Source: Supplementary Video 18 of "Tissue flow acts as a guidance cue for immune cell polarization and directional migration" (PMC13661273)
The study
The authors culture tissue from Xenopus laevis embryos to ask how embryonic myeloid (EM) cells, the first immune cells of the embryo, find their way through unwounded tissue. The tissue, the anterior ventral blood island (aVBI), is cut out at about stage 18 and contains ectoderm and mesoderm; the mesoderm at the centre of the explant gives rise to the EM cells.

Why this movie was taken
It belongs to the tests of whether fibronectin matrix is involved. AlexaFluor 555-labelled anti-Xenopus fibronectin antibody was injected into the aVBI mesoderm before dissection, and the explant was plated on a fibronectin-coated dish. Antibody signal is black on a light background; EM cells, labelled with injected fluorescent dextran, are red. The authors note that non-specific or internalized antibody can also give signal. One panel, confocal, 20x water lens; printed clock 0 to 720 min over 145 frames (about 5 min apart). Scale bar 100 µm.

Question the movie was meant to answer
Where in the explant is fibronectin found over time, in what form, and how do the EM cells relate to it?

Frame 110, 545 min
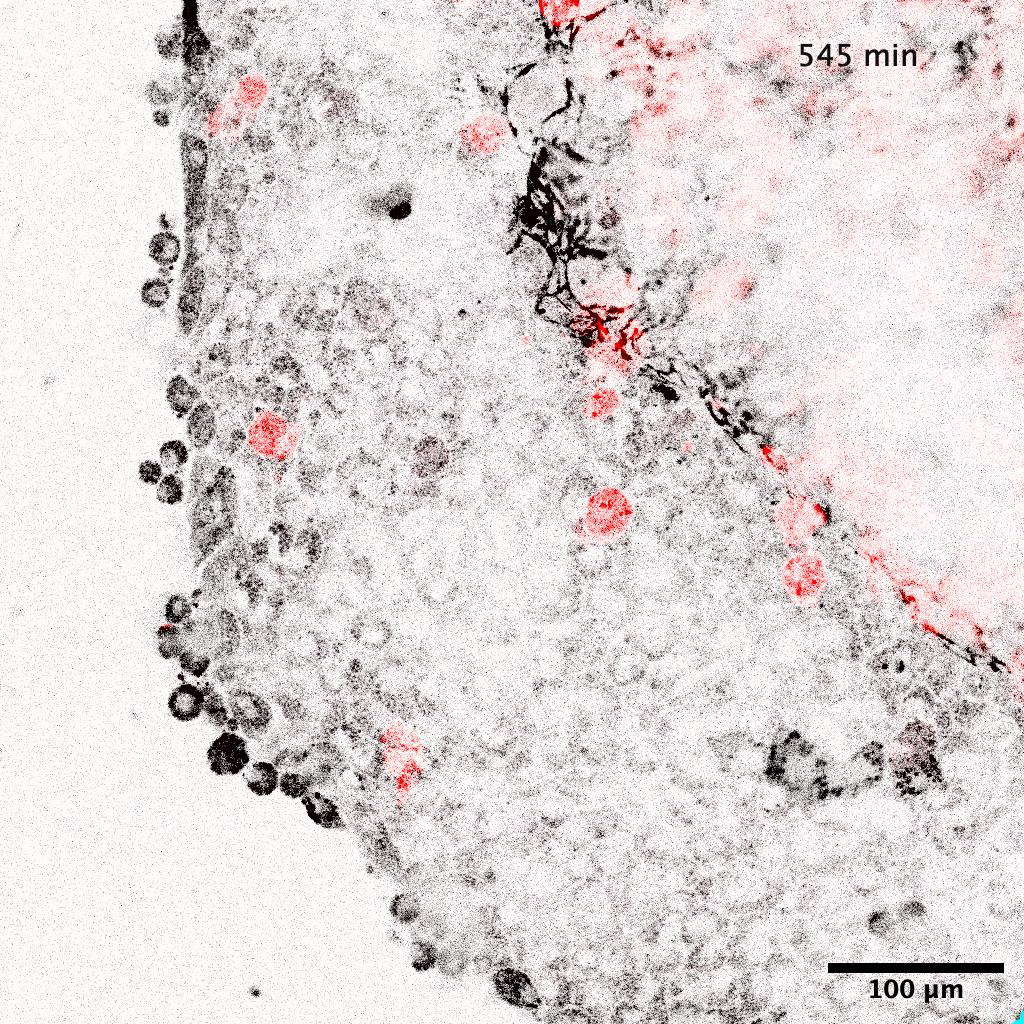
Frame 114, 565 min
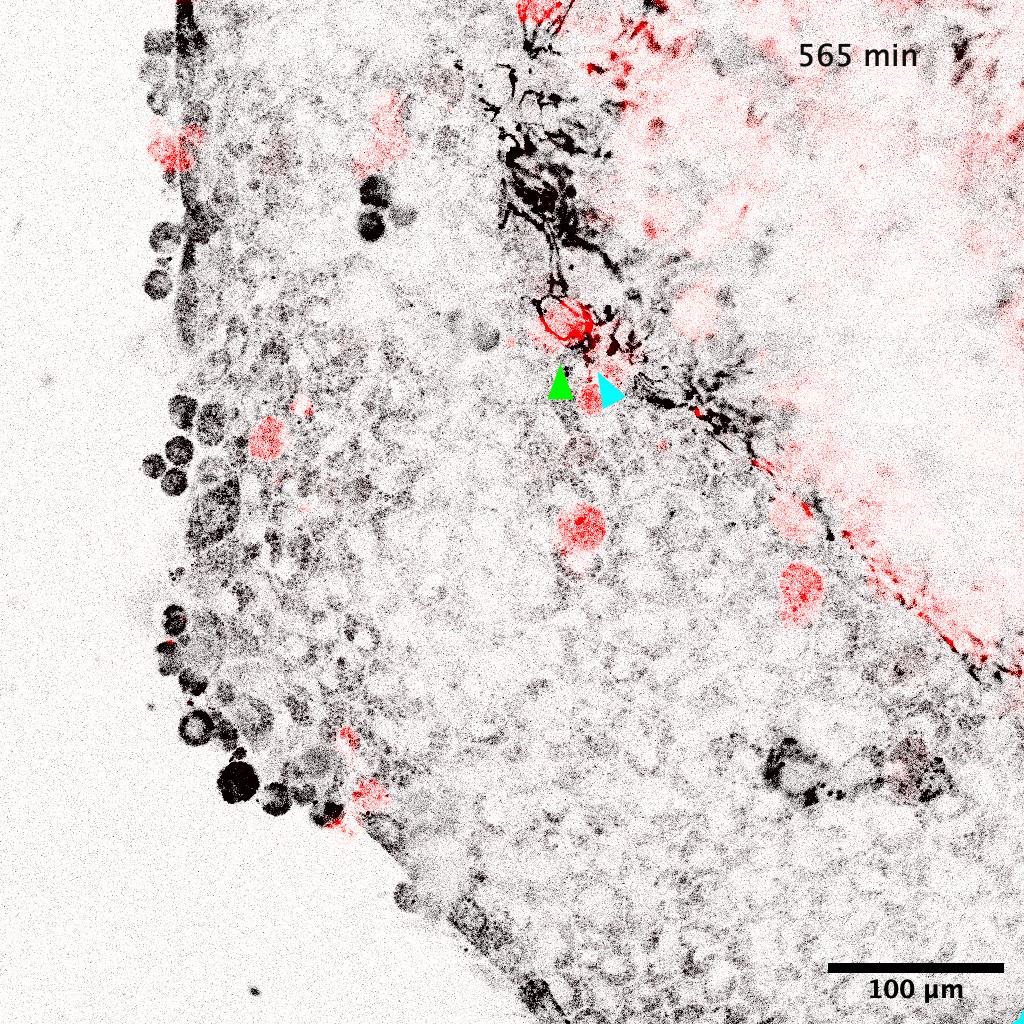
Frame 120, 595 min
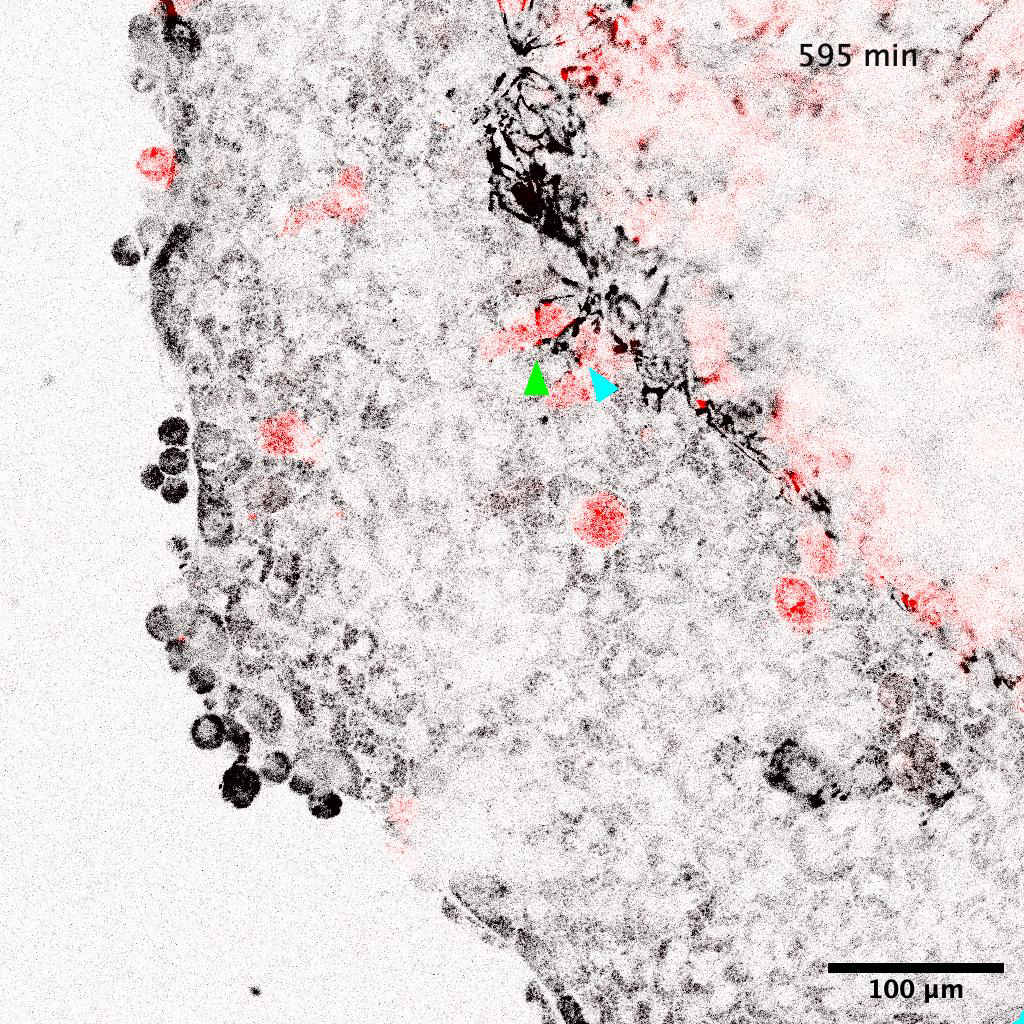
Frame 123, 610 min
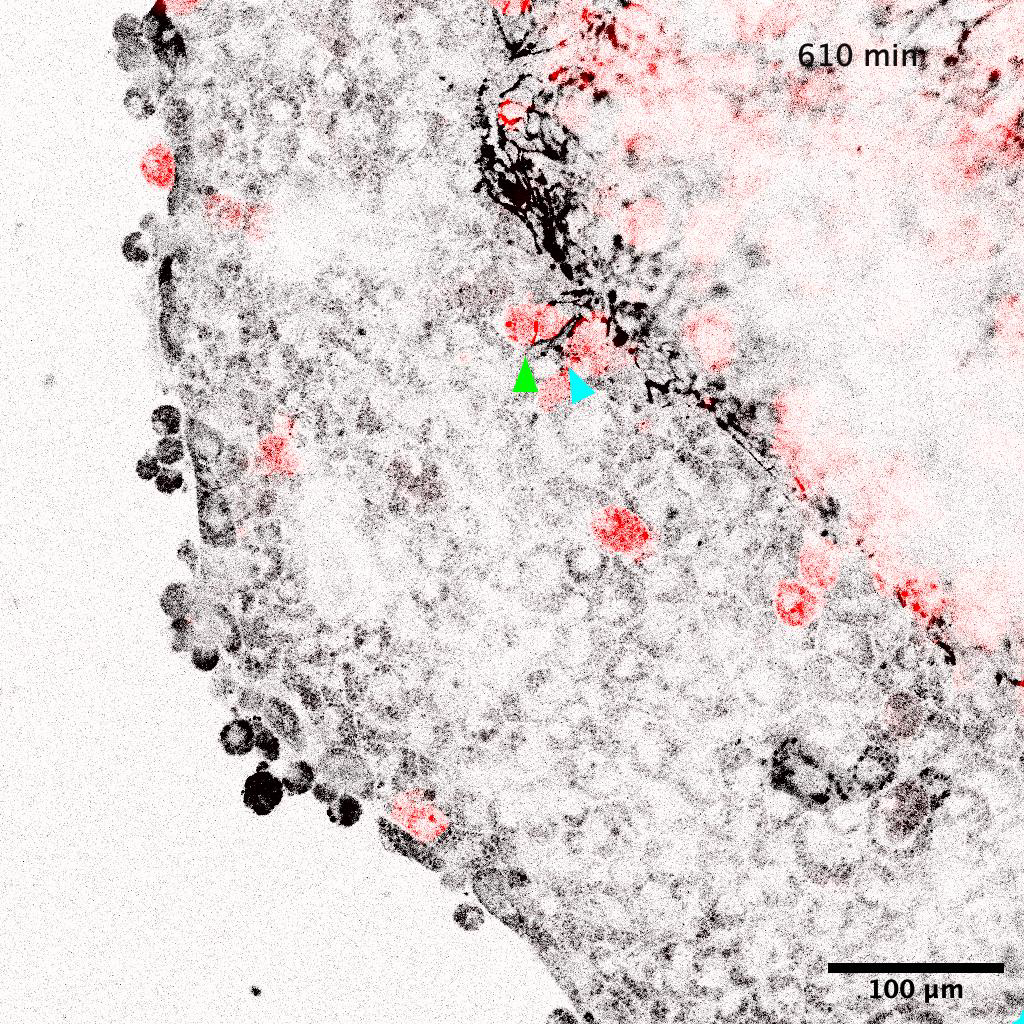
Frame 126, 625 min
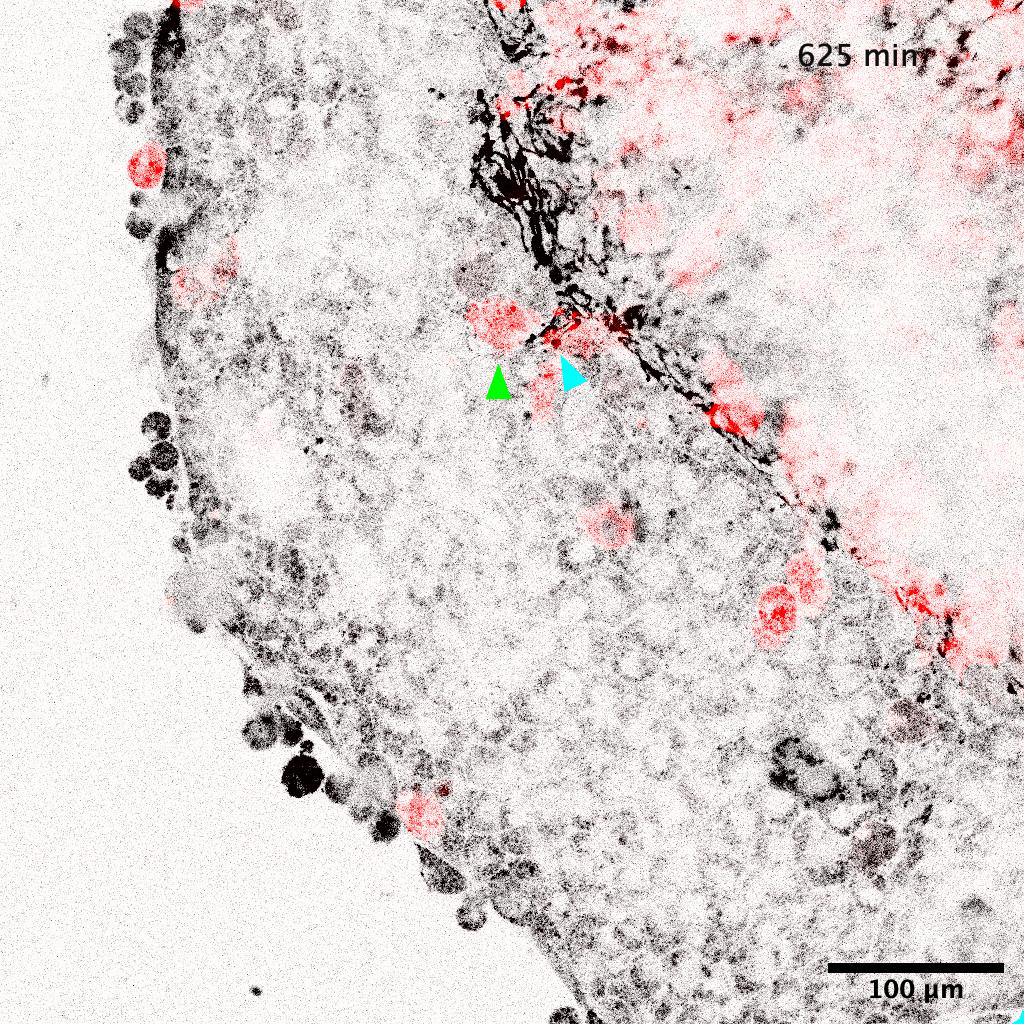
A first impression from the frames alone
Two crossing modes through the same fibronectin: quick passage through a loop, and a collared, pinched, stalled passage. In the frames, one EM cell passes the upper loops in about 15 min. The loops stay behind, look parted, and then collapse. Another EM cell sits in a collar of strands at the lower end, takes an inner/outer lobed shape with a strand across its waist, stalls, and frees itself only by about 640 min. Inference: local pore size or strand tension, more than fibronectin as such, sets crossing time, so embryonic tissue without a wound may gate immune-cell entry mechanically. The background frames fibronectin as a possible guide; a deformable barrier is a different role.

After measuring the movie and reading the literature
Immune cells push through fibronectin loops at varied speeds
In one film of frog embryo tissue, six young immune cells left their birthplace through or past a fibronectin mesh in roughly 10 to 60 minutes each, which is too few and too uneven to show two distinct ways of crossing or that tight openings set the pace.

The first immune cells of a frog embryo arise in mesoderm and crawl out into the ectoderm. In this explant a mesh of fibronectin strands lies at the mesoderm edge. The first reader contrasted a cell slipping through a loop with one collared, pinched and stalled, and proposed that pore size or strand tension gates exit.

Several tests this needs cannot be run: depth, nuclei, pore width and tension were not imaged, and no strand was cut. So cause is untested.

Both passages are there. One cell leaves through open loops between 530 and 545 min, and the loops later fold. Lower down, strands ring a cell from about 560 min, an outer lobe grows, and the cell is clear by about 625 min. The ring is in the antibody-only green channel. Red is added onto inverted grey, so cells show only where pixels are dark; the red collar is partly a display effect.

The sharp contrast is not established. The quick cell had been at the loops since 500 min, pushed a tongue through, withdrew it and tried again: 40-45 min in all, against about 60 for the slow cell. Four other crossings took about 10-15, 35, 40 and 50 min. Six cells from one explant cannot separate two modes from one spread. A seventh, which I first counted as a fast follower, is dropped because two bodies merge.

The slow cell is not clearly pinched in this plane: 18-20 µm where the strand crosses at 590-595 min, between lobes of 19-23 µm; at 600 min the strand lies on its widest part. A cell in ectoderm with no strand necks more. Against my reading, strands cover more of the three slowest cells (peak 22-37%) than of the other three (5-10%). That fits a dense mesh slowing exit, though time and cover are both read from the same strands.

The authors already describe cells "moving through and interacting with" this mesh (Fig. 4f legend), without crossing times in the passages read; fibronectin knockdown left similar numbers dispersed, 71.9 against 66.7. This speaks against a strong gate but not against short delays. In zebrafish skin, macrophages pass collagen holes in 5-30 min or linger up to 120 min, and holes may shrink afterwards.

What stands is modest: six embryonic myeloid cells in one explant passed a fibronectin edge in about 10-60 min without a wound. That is a new setting for a known behaviour. Volume imaging with nuclear and membrane labels in several explants would test whether mesh density sets the delay.

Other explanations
(a) Local mesh density, pore size or tension sets crossing time (the reader's view). FOR: larger strand cover in the three slowest cells (0.22-0.37) than in the other three (0.05-0.10); a closed ring in two slow cells. AGAINST: lower cell not clearly narrowed at the strand; a strand-free cell necks more; cover measure partly circular; no pore, tension or nuclear measurement. About 0.25.
(b) The lower cell passes above or below the strand, and the waist strand is optical overlap. FOR: single plane, additive display, strand on the widest part at f121. AGAINST: ring follows the outline for several frames. About 0.2; compatible with the best explanation.
(c) The lobed lower body is two touching cells. FOR: masks merge with neighbours at f115 and f125. AGAINST: where it segments alone the area stays about 600-950 µm2 as one lobe grows and the other shrinks. About 0.05.
(d) Loop folding is caused by the cell. The loops also change at f100-106, before passage, and the whole edge moves; cannot be told.

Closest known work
PMC6581915 (opened; zebrafish skin) is nearest: macrophages pass existing holes in the collagen I layer in 5-30 min, others sit in the layer up to 120 min, and holes sometimes shrink after passage. Same: quick and slow matrix crossing, holes closing, holes as rate-limiting portals. Different: collagen/basement membrane, tumour-associated, larva. Left as new: the fibronectin edge of unwounded embryonic mesoderm, probing and withdrawal (1 cell), a ring round the body (2 cells).
PMC11894099 (opened; Drosophila): immune cells and their nuclei deform under confinement in living tissue; no fibronectin mesh.
PMC8735623 (not opened; abstract): Drosophila macrophages infiltrating against tissue resistance.
PMC6627020, PMC11338266 (not opened; abstracts): pores and nuclear deformation in cultured tumour cells.

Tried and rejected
Two crossing classes: six timed cells cannot establish them. Pinch at the strand in the lower cell: tested at three thresholds with a positive control, not found. Fast follower through the same lower end, which I first counted: withdrawn, since the first tracker locked on a neighbour and retracking left identity open. Tight neck of the upper cell: threshold-dependent, not relied on. Comparison across movies: no movie opened has this label.

